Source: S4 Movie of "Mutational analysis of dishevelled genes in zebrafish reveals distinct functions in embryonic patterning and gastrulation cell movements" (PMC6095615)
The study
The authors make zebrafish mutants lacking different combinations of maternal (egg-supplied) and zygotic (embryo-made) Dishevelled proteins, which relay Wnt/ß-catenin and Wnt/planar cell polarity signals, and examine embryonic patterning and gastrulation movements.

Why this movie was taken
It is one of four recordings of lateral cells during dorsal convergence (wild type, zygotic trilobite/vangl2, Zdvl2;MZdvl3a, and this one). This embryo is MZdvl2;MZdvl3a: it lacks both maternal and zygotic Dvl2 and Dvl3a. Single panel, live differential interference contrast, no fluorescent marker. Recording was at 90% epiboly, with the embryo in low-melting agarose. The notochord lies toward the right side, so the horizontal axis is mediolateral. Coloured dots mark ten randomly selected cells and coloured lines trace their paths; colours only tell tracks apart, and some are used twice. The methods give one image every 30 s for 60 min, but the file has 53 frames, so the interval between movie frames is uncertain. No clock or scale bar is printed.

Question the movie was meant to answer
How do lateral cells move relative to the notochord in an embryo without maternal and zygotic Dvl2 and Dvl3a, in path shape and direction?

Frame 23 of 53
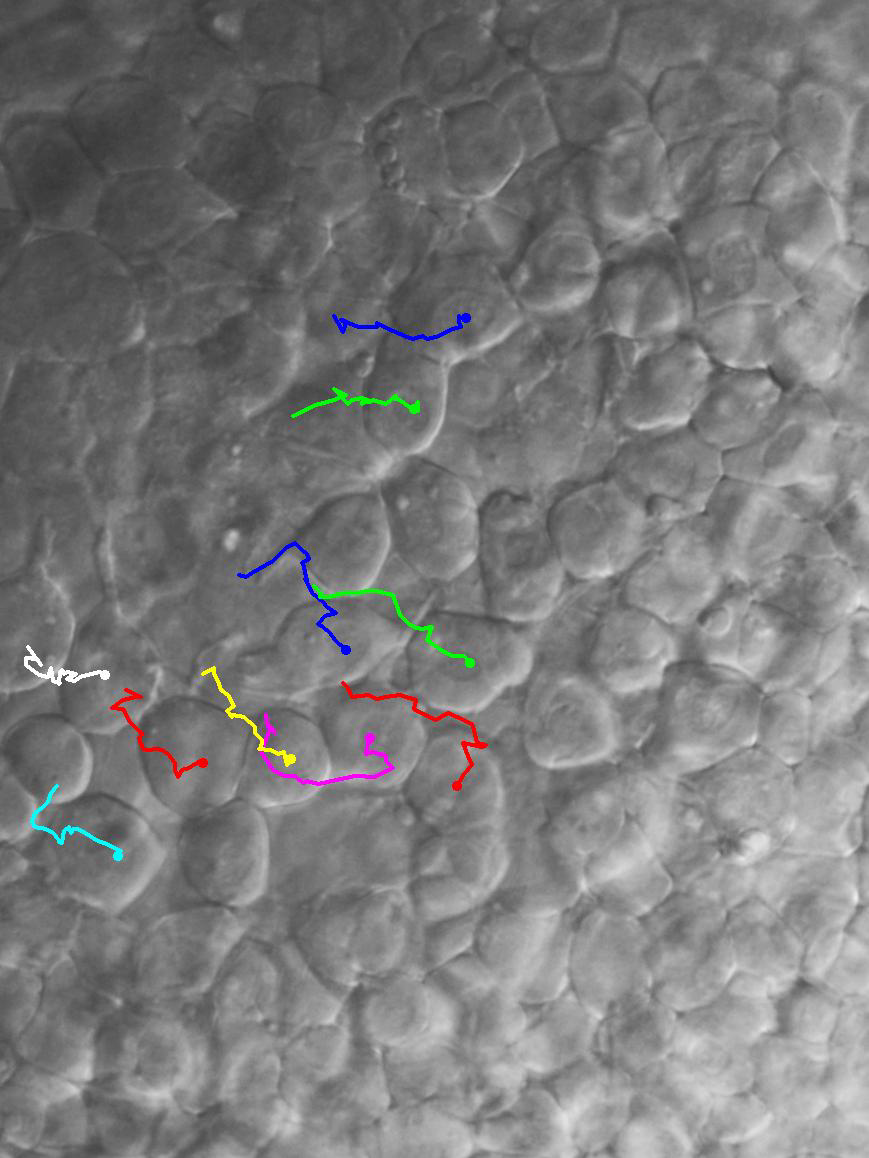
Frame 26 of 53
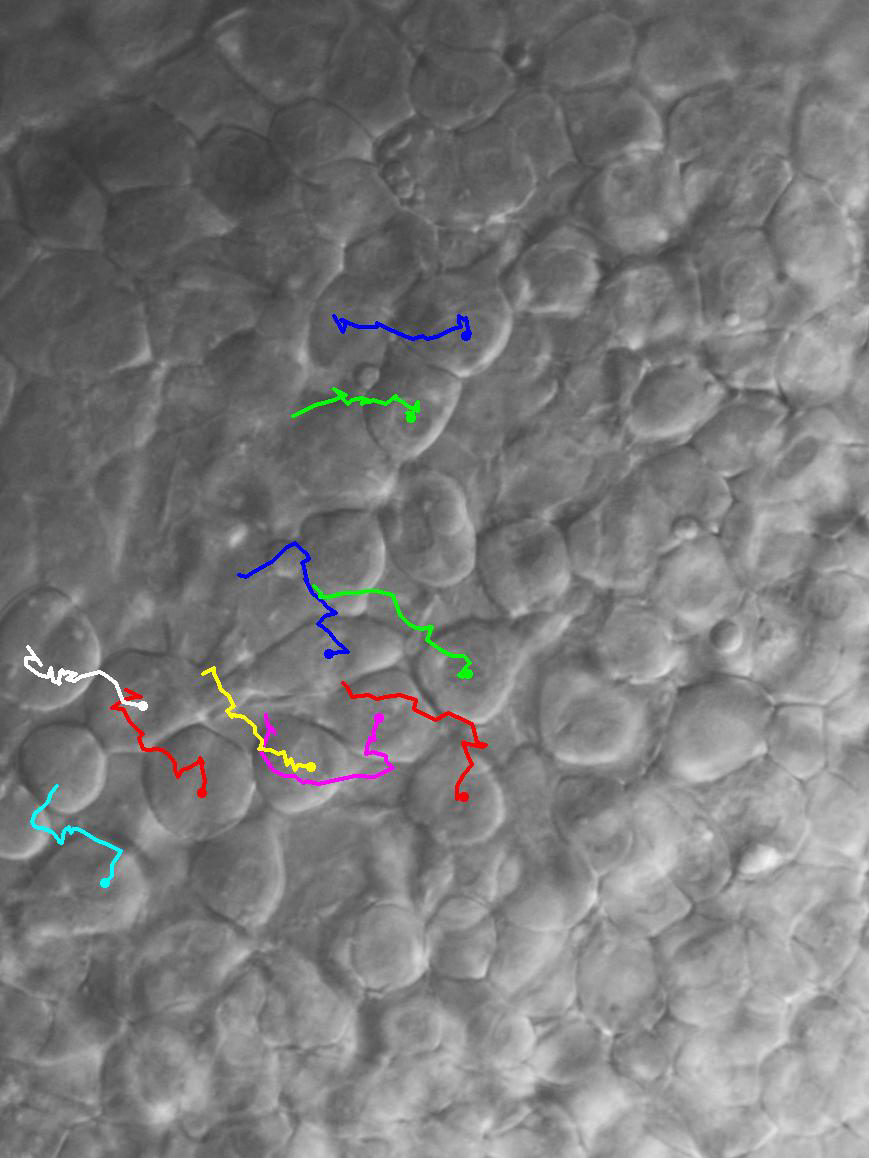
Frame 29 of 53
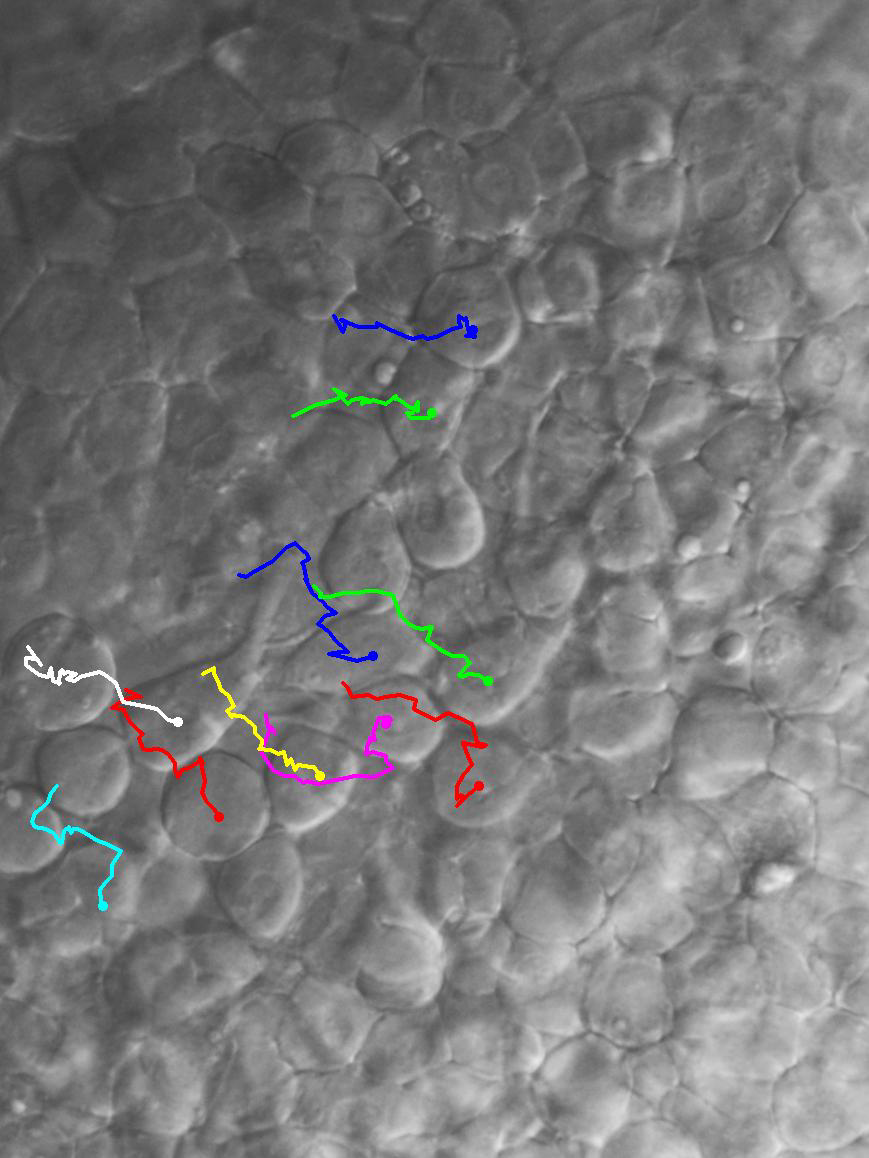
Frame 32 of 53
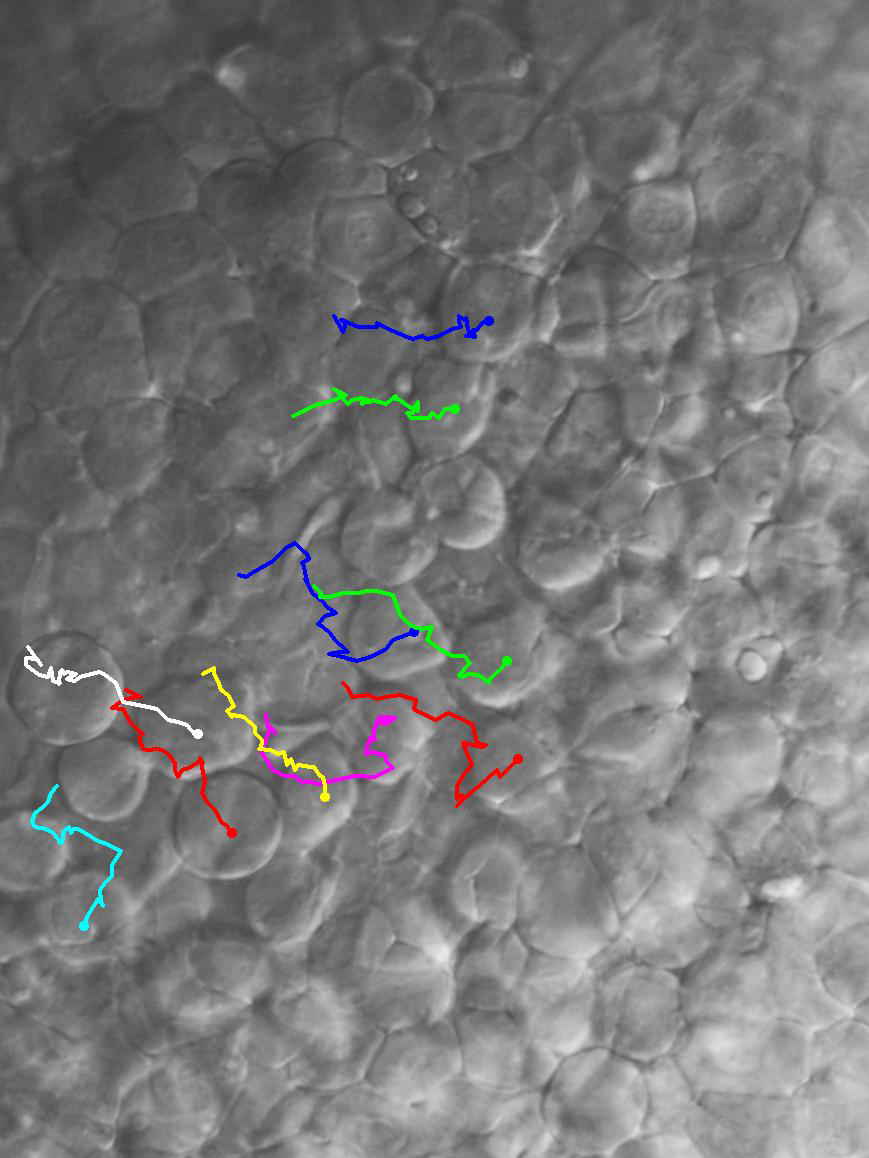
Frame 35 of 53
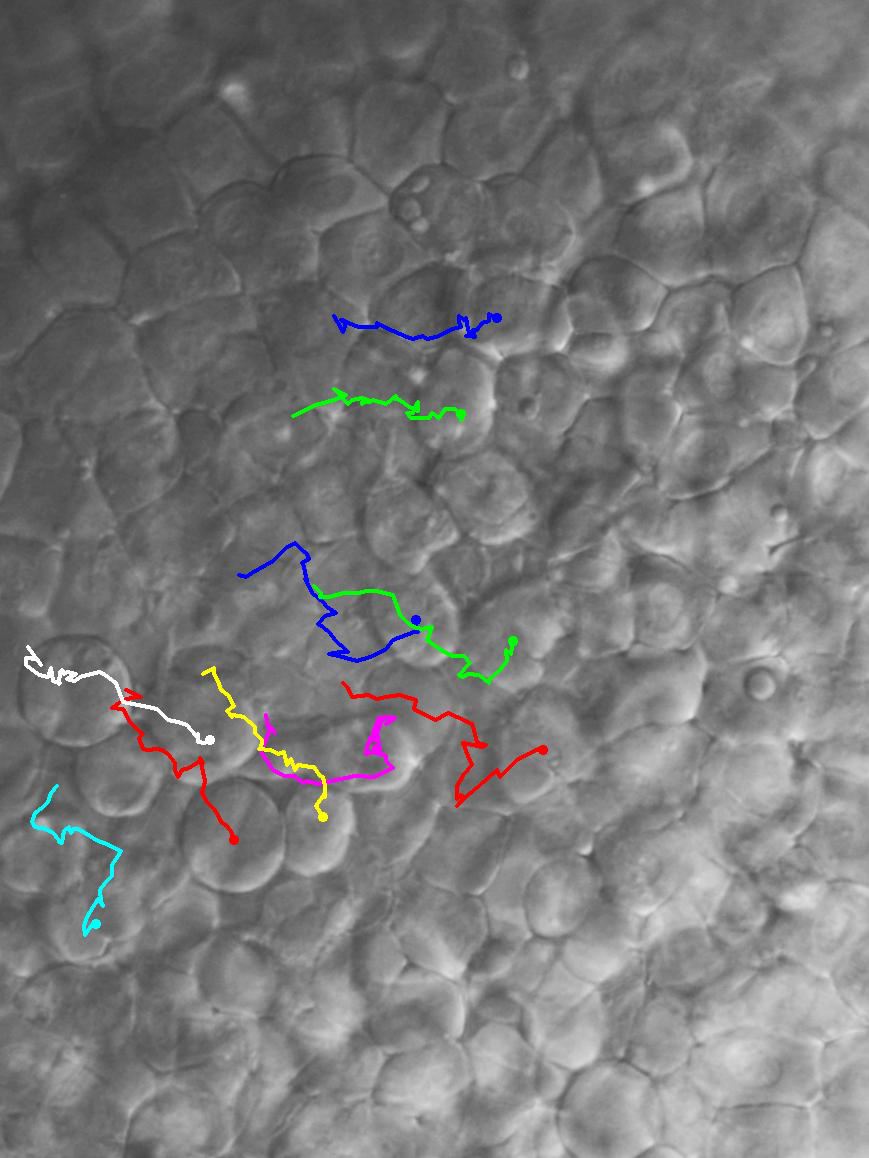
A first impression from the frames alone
Several separate cells reverse their anteroposterior heading within a few frames, and lateral cells turn later. The notes treat the bends as separate failures of direction. Read together, the lowest leading cell and both middle-pair cells drift one way along the anteroposterior axis, reach an extreme at about frames 26-30, then turn back while moving medially, so all three paths are V-shaped. Two lateral cells make a similar turn later: the lowest lateral cell at about frames 32-41 and the marked cell behind the lowest leading one at about frame 42. The cell tracked through the second division never clearly turns. Near-synchronous turning suggests a shared cue, such as a local flow change, relayed contact or an embryo tilt, rather than independent loss of polarity. A medial-to-lateral delay would suggest a spreading signal, but it rests on few cells. Notes 13 and 17 found unmarked cells moving the opposite way after the turn, which argues against simple embryo drift.

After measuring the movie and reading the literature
A small patch of cells turns back together
In one fish embryo lacking Dishevelled 2 and 3a, three of ten marked cells and some unmarked tissue beside them turned from tailward to headward within a few frames while most surrounding tissue kept going; why they turned, and whether the mutation matters, is untested.

Posterior is down and the notochord lies to the right. In this MZdvl2;MZdvl3a embryo, 3 of 10 marked lateral cells, the lowest leading cell and the middle pair, reach their most posterior points at frames 26, 28 and 27 and go back anteriorly by 60-111 px. By eye the dots stay on cells. The observation stands.

That the turn is shared is less secure. The dots alone do not show it: three turns within three frames arise in 7% of shuffled sets, and in 20% of those with six or more turners. The magenta cell, among the three, does not turn with them. The unmarked tissue gives the support. Of 483 image-patch chains through frames 18-40, 23 reverse, all in one block around the three cells, at frames 25-31. These patches overlap, and only about six lie on unmarked tissue largely clear of the overlay, roughly two cells. The chain control followed one of the three named cells and lost the other two. Tissue on all four sides keeps moving posteriorly, which argues strongly against tilt or drift.

I therefore read this as a local change of motion shared by about five neighbouring cells, at about 65%. Coincidence and a depth effect remain possible: focus falls during the movie, and velocity correlation does not decline with distance between marked cells. Relative to the field the two top cells also move anteriorly, so the limits of the patch are uncertain.

The medial-to-lateral delay is not supported: p=0.12 with seven cells, one medially placed cell turned at frame 11, and later windows hold 1 of 266 and 0 of 273 reversing chains.

The cause is untested. One middle cell extends a process toward its later direction and the other is elongated at about frames 24-30; this may be pulling or passive stretch.

None of three other movies has a marked cell passing the criterion, but two adjacent WT chains of 66 reverse early and WT coverage is poor, and there is one movie per genotype. No genotype effect is shown; overall co-movement equals wild type.

The paper already reports zigzag and back movement and plots a path ratio. Neighbour coordination under Wnt/PCP loss is known (PMC6365057). What is left is a caution that neighbouring tracks in Fig 9X may not be independent samples, from one event in one embryo.

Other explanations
1. Independent changes of heading that coincide: about 17%. For: chance not excluded among ten dots, magenta different, no distance dependence. Against: contiguous block with unmarked tissue, though patches overlap.
2. Focal-depth change or a layer sliding past: about 11%. For: focus falls (Laplacian variance 1.40 to 1.06) and the red cell blurs after f28. Against: outlines can be followed through the turn. Not testable in one plane.
3. Embryo tilt or stage drift: about 3%. Against: surrounding regions keep heading. The vangl2 movie shows what field-wide bending looks like: all row bands lose medial speed between f1-14 and f14-27, and mean-track and field AP velocity correlate at 0.93 smoothed; here that value is 0.76, so part of the tracks' common motion is field motion.
4. Signal spreading medial to lateral: about 2%. p=0.12, n=7.
5. Tracking or overlay error: about 2%. Dots sit on cells by eye; 3 of 10 control chains were lost.

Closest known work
PMC6095615 (source; passages and Fig 9 opened): same cells, forward-and-back zigzag reported. Left as new: that 3 of 10 marked cells and adjacent unmarked tissue make one of these bends at about the same time.
PMC6365057 (passages opened), nearest outside paper: states that wnt11 mutants lose migration directionality and coordination in the prechordal plate; scores movement correlation with neighbours after MZfz7a/b transplants. Same: coordination of mesendoderm under Wnt/PCP. Differs: axial tissue; no shared reversal in the passages read.
PMC6023614 (passages opened): MZpitx2c, meandering endoderm and reduced lateral convergence; no turn timing in the passages read.
PMC5677176, PMC11871229, PMC9473572, PMC8481280, PMC12227548: abstract openings only, not opened; no synchronous local reversal there. Four searches, so absence is weak evidence.

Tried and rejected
First dot tracker stuck on path knots and was replaced. First flow run and one chain run timed out and were completed later. Single-step nearest-grid flow matched tracks only moderately (r 0.56, slope 0.34), so I used chained patches checked backward. Whole-field drift as cause rejected. Medial-lateral delay and distance scaling not supported. AP-velocity pair correlation (0.21, smoothed) is no higher than WT (0.22) or vangl2 (0.51), so general co-movement is not special here. Not done: cell-by-cell segmentation of unmarked cells, a contiguity null, 3D.

